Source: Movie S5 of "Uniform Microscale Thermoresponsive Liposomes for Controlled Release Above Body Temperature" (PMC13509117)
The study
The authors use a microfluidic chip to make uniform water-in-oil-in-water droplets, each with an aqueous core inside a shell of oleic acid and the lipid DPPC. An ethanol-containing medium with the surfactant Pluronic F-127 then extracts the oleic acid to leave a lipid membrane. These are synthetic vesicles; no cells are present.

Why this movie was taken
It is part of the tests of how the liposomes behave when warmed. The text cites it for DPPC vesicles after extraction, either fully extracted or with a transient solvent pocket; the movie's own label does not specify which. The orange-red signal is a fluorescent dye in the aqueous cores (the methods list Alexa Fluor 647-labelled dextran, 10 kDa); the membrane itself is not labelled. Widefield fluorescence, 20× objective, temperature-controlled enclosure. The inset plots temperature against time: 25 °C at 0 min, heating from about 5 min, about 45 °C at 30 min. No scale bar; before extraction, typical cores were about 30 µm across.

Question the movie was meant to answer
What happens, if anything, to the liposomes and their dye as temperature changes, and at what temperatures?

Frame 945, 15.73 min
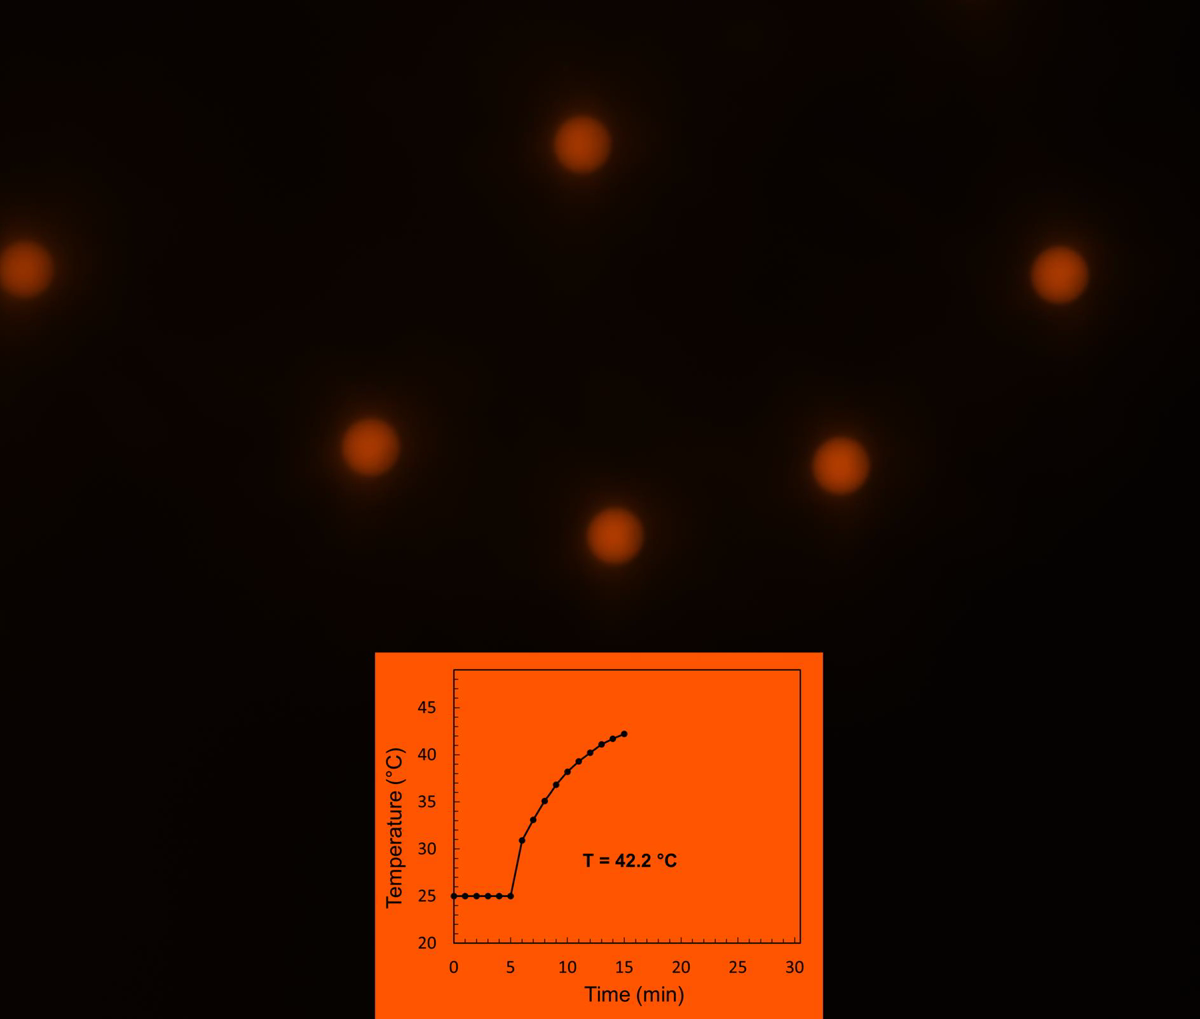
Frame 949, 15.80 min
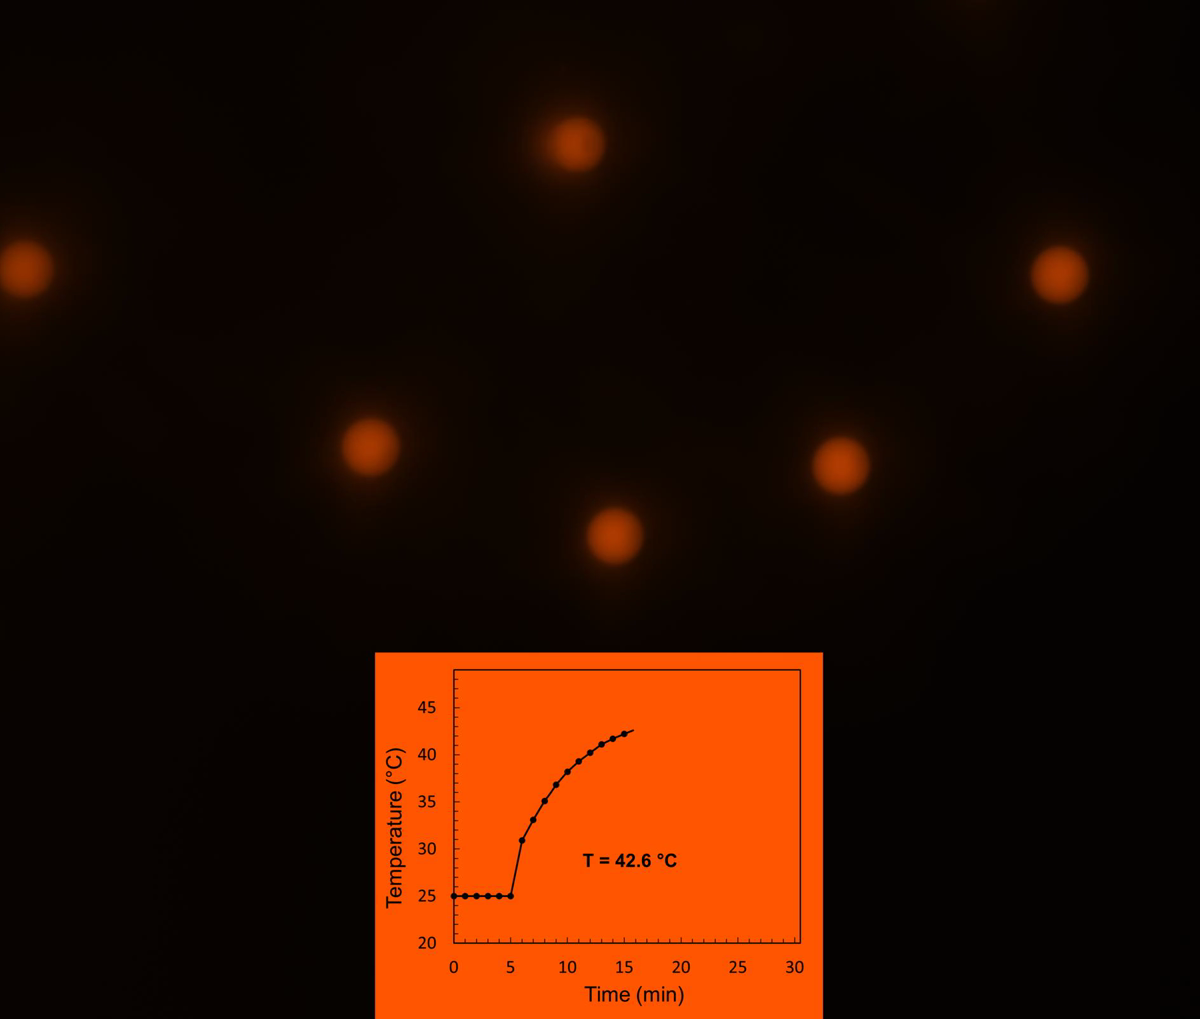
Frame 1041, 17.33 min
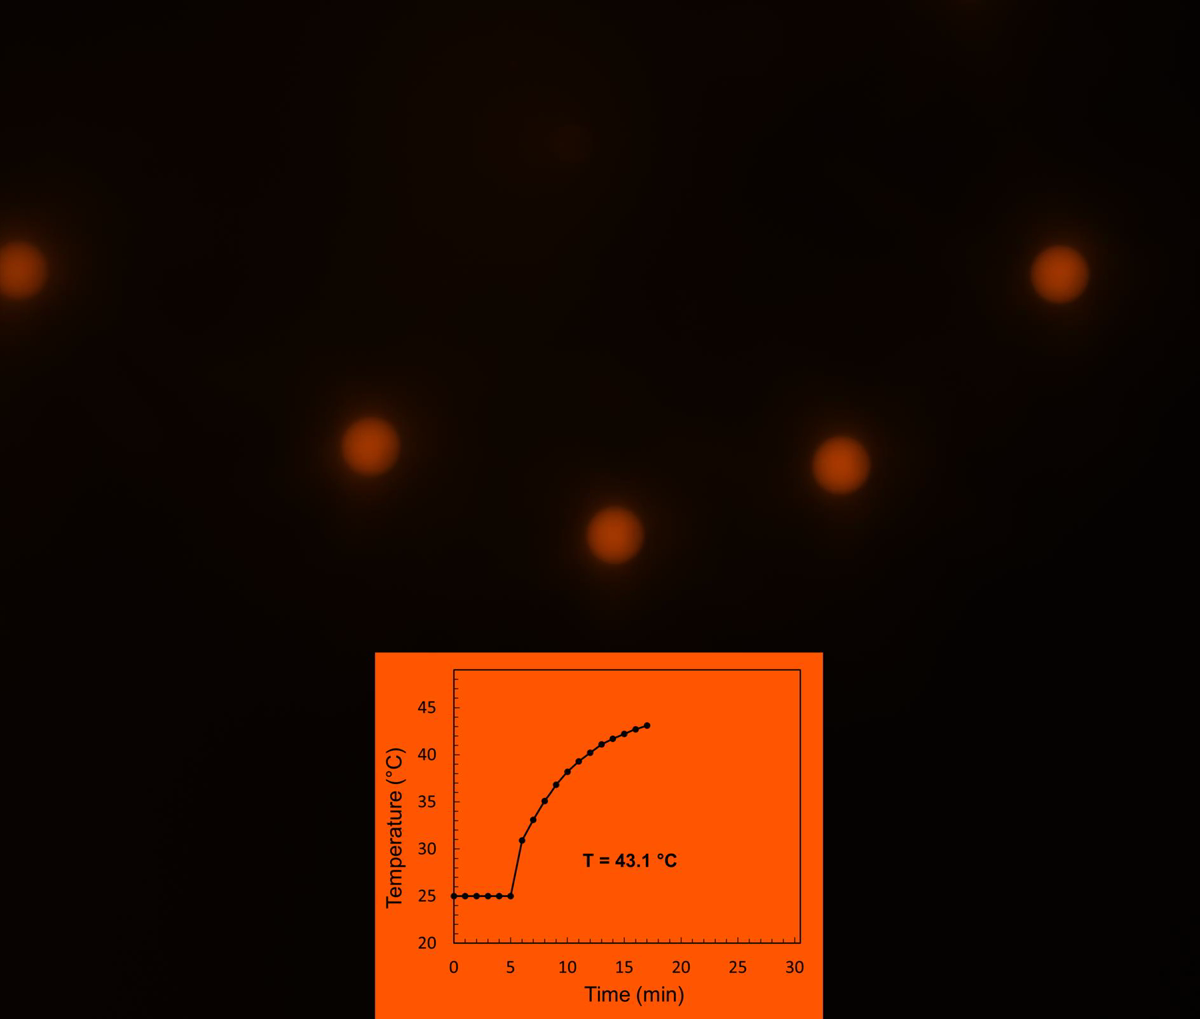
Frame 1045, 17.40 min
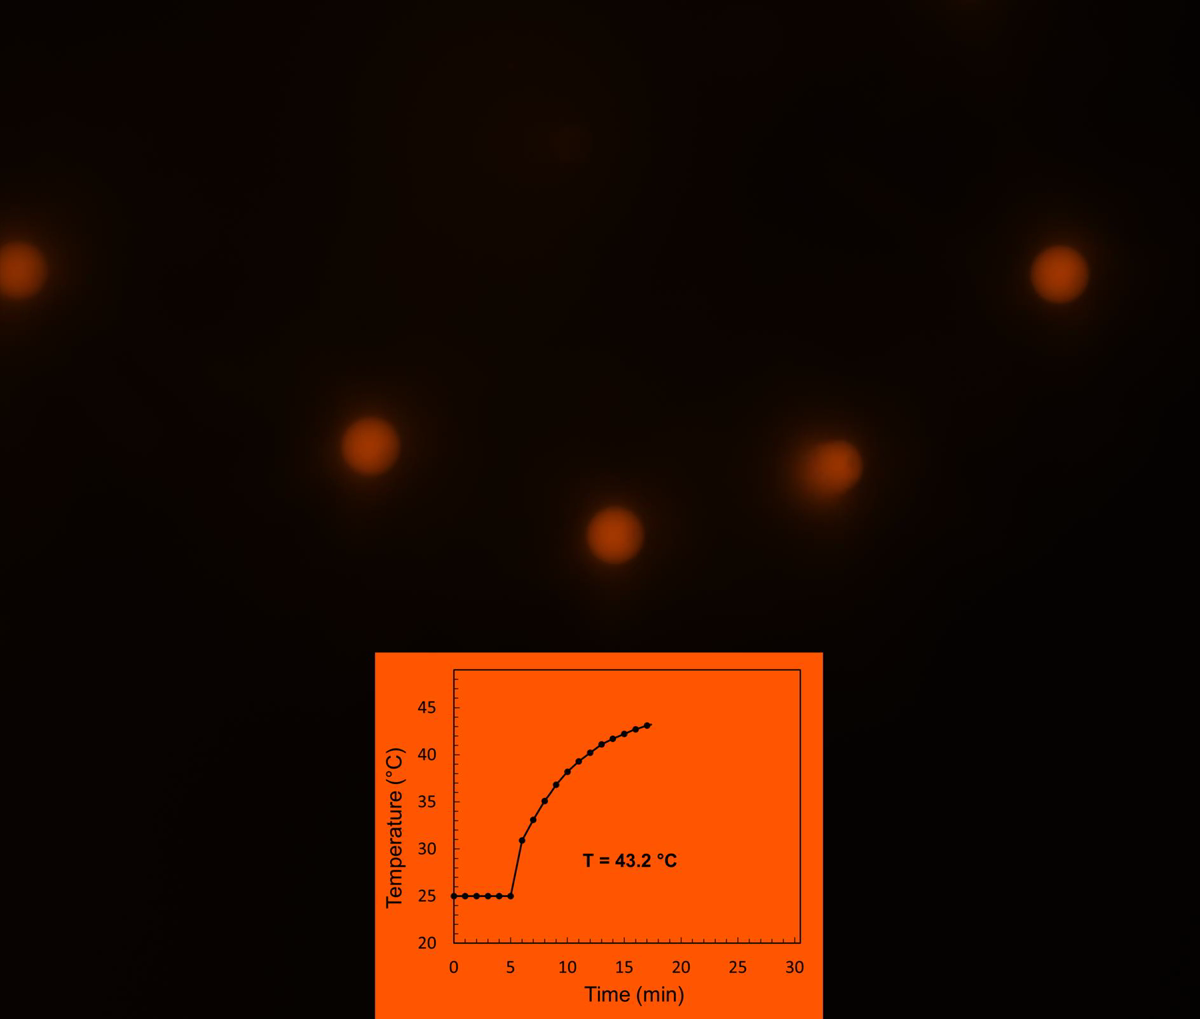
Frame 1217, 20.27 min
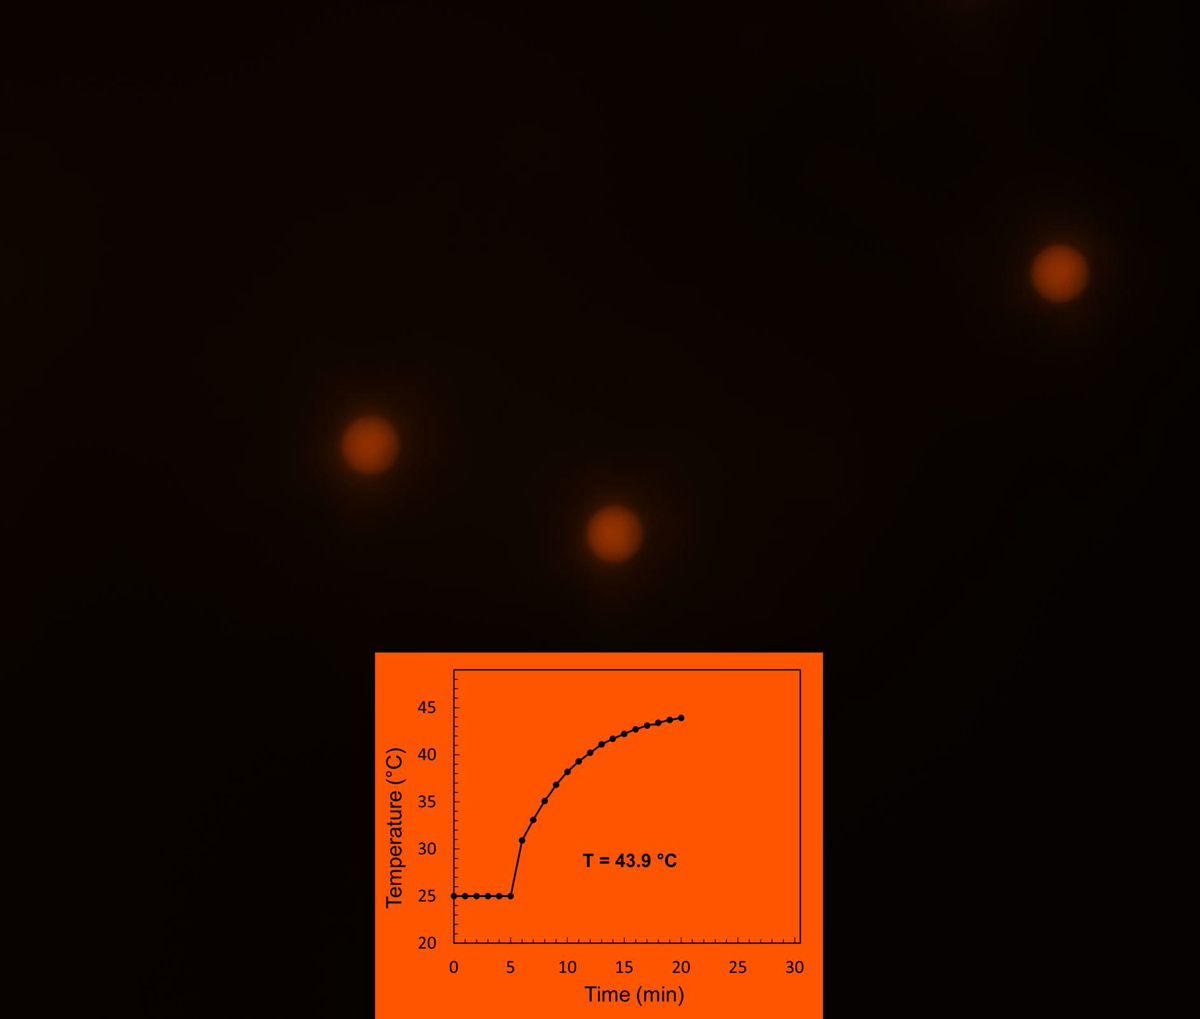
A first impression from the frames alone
Slow one-sided emptying: a core contracts to about three quarters of its diameter and leaks through a hole that lasts over a minute. Seen: one edge of the upper-middle core blurs into a dye cloud while the opposite edge stays sharp and moves toward the leak. A smaller round core with a dimmer far cap remains, and its signal halves about every 25 s. The lower right vesicle's far wall sweeps only about a third of a diameter in 12 s, then no core is left. Known: pores in fluid phosphatidylcholine vesicles in water usually close in milliseconds (electropores in about 50 ms, PMC9710609), and a bilayer cannot lose over 40% of its area by elastic shrinkage. Inference: if cores are 30 µm and the dextran diffuses at roughly 100 µm²/s (assumed), the second phase needs a hole of about 0.5-1 µm radius held open. Recoil from an expelled jet would push the core away from the hole, but the far wall moves toward it. A film retracting into a thick rim or a solvent lens fits better, and the dim far cap could be that lens. This would be rupture of an incompletely thinned emulsion film, not poration of a clean bilayer.

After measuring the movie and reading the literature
Some heated vesicles half-empty, then leak slowly
When warmed, four of six artificial vesicles that could be measured spilled their dye and vanished within about 20 seconds, but two shrank to a smaller ball that went on leaking dye for about one to one and a half minutes.

What could not be tested comes first. The membrane is unlabelled, this is the only heating movie, no figure image could be opened, and frames were available every 4 s. The cause of the behaviour is therefore inference.

What is seen. Edge fits show all seven cores at constant radius until they opened. I applied one edge test to the six that lie fully in view. Four lost their outline soon after opening: top right, right, lower right and bottom. Two did not. The upper-middle core kept a round outline at a nearly fixed place for over 70 s, and the lower left for about 56 s. The first reader's observation is right, and it has one repeat: 2 of 6.

In the upper-middle vesicle the left edge blurred into a cloud while the right wall moved inward 10 px in 16 s. Volume fell by 44% in 16 s, 52% in 24 s and 59% by 56 s, ending at 0.74 of the diameter. Its excess signal then halved every 24 s for about 100 s; neighbours faded only 5-6%. The lower left remnant ended near 0.68 of its diameter; its half-life shortened from 20 to 15 s, so its decay is less simple.

What is inferred. Partial bursting followed by lasting leakiness is the best reading for these two vesicles. The stronger claims are not settled. A single hole is not shown: it would need a radius of about 2.5-3 µm, using the diffusion I estimated from the free clouds (assuming 30 µm cores), but many small pores fit equally. The wall's movement toward the leak is real, yet free dye also drifts left and five of six leaks point roughly left, so flow or attachment may add to it. The dim cap, read as an oil lens, appears in one remnant of two and was partly there before opening. A retracting film with residual oil stands at about 30%; a bilayer softened by Pluronic at about 40%.

Novelty. The paper speaks of abrupt rupture and plots intact fractions; its text and captions mention no remnant or slow emptying, but its figures remain unseen. The nearest work, PMC8188222, shows partial bursting to smaller vesicles and minutes-long permeability in charged vesicles after electric pulses or detergent. What is left as new is the heated, solvent-extracted system and contraction over tens of seconds, from two vesicles in one movie. A lipid and oil label with fast imaging would decide the mechanism.

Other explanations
(1) Bilayer softened by Pluronic F-127 with low edge tension, no oil needed: about 40%. For: the authors' hypothesis; PMC8188222 reports partial bursting and lasting permeability when edge tension is low. Against: 4 of 6 vesicles still show an edge ring 4 s after opening starts, slower than the ~100 to <500 ms collapses in PMC11481189; viscosity here is unknown. Untested. The remaining 30% is left to mixed or other membrane causes.
(2) Pinning to the glass at the leak side, or background flow: may explain much of the centre shift. Free clouds drift left at about 0.5-1 px/s, and 5 of 6 leaks point within about 30° of left. Far-wall steps of 6-8 px per 4 s in upper-middle, right and lower right exceed that drift, so the wall does retract; the reader's 'no recoil' argument is not decisive. Not tested separately.
(3) Out-of-focus cloud mistaken for a core: under 5%; the same test on four vesicles without remnants loses the edge.
(4) Bleaching or lamp change: rejected for this decay, though intensities do vary over the whole movie.
(5) Compression ghosts: rejected for the remnant (new radius and position), not excluded for the dim cap.

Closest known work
PMC8188222 (opened), nearest: charged giant vesicles after electric pulses or detergent show collapse, partial bursting to a smaller vesicle with tubules, and permeability lasting minutes through pores >13 nm. Same: mixed complete and partial bursting, smaller remnant, long leak. Differs: trigger, charged lipids, macropores in milliseconds, no solvent or Pluronic. Left as new: the same fate after heating solvent-extracted DPPC/Pluronic vesicles, with contraction over tens of seconds, in 2 of 6.
PMC11481189 (opened): vesicle explosion with rim accumulation or tubules, or transient pores; collapse in about 100 to <500 ms.
PMC3705284 (opened): melittin opens large unstable pores and shrinks liposomes in phases.
PMC5982195 (opened): emulsion-made DPPC-containing vesicles release dye on heating through their mixing transition.
PMC9710609 (opened): macropores in phosphatidylcholine vesicles last about 50 ms, as the reader cited.
PMC13014223 (passages read): solvent dewetting of double emulsions; rupture at high solvent, nothing seen on slow heated release.

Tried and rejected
Fixed-threshold diameters suggested cores shrink before rupture (80 to 66 px); edge fits show constant size, so this was a brightness effect. Dim cap as a solvent lens: 1 of 2 remnants, partly present before opening. My first version's volume loss of 55-60% in 15-20 s: wrong, corrected. A single exponential for both remnants: holds for upper-middle, not lower left. Duplicate frames: none among kept frames. Only every fourth frame (4 s) could be measured.

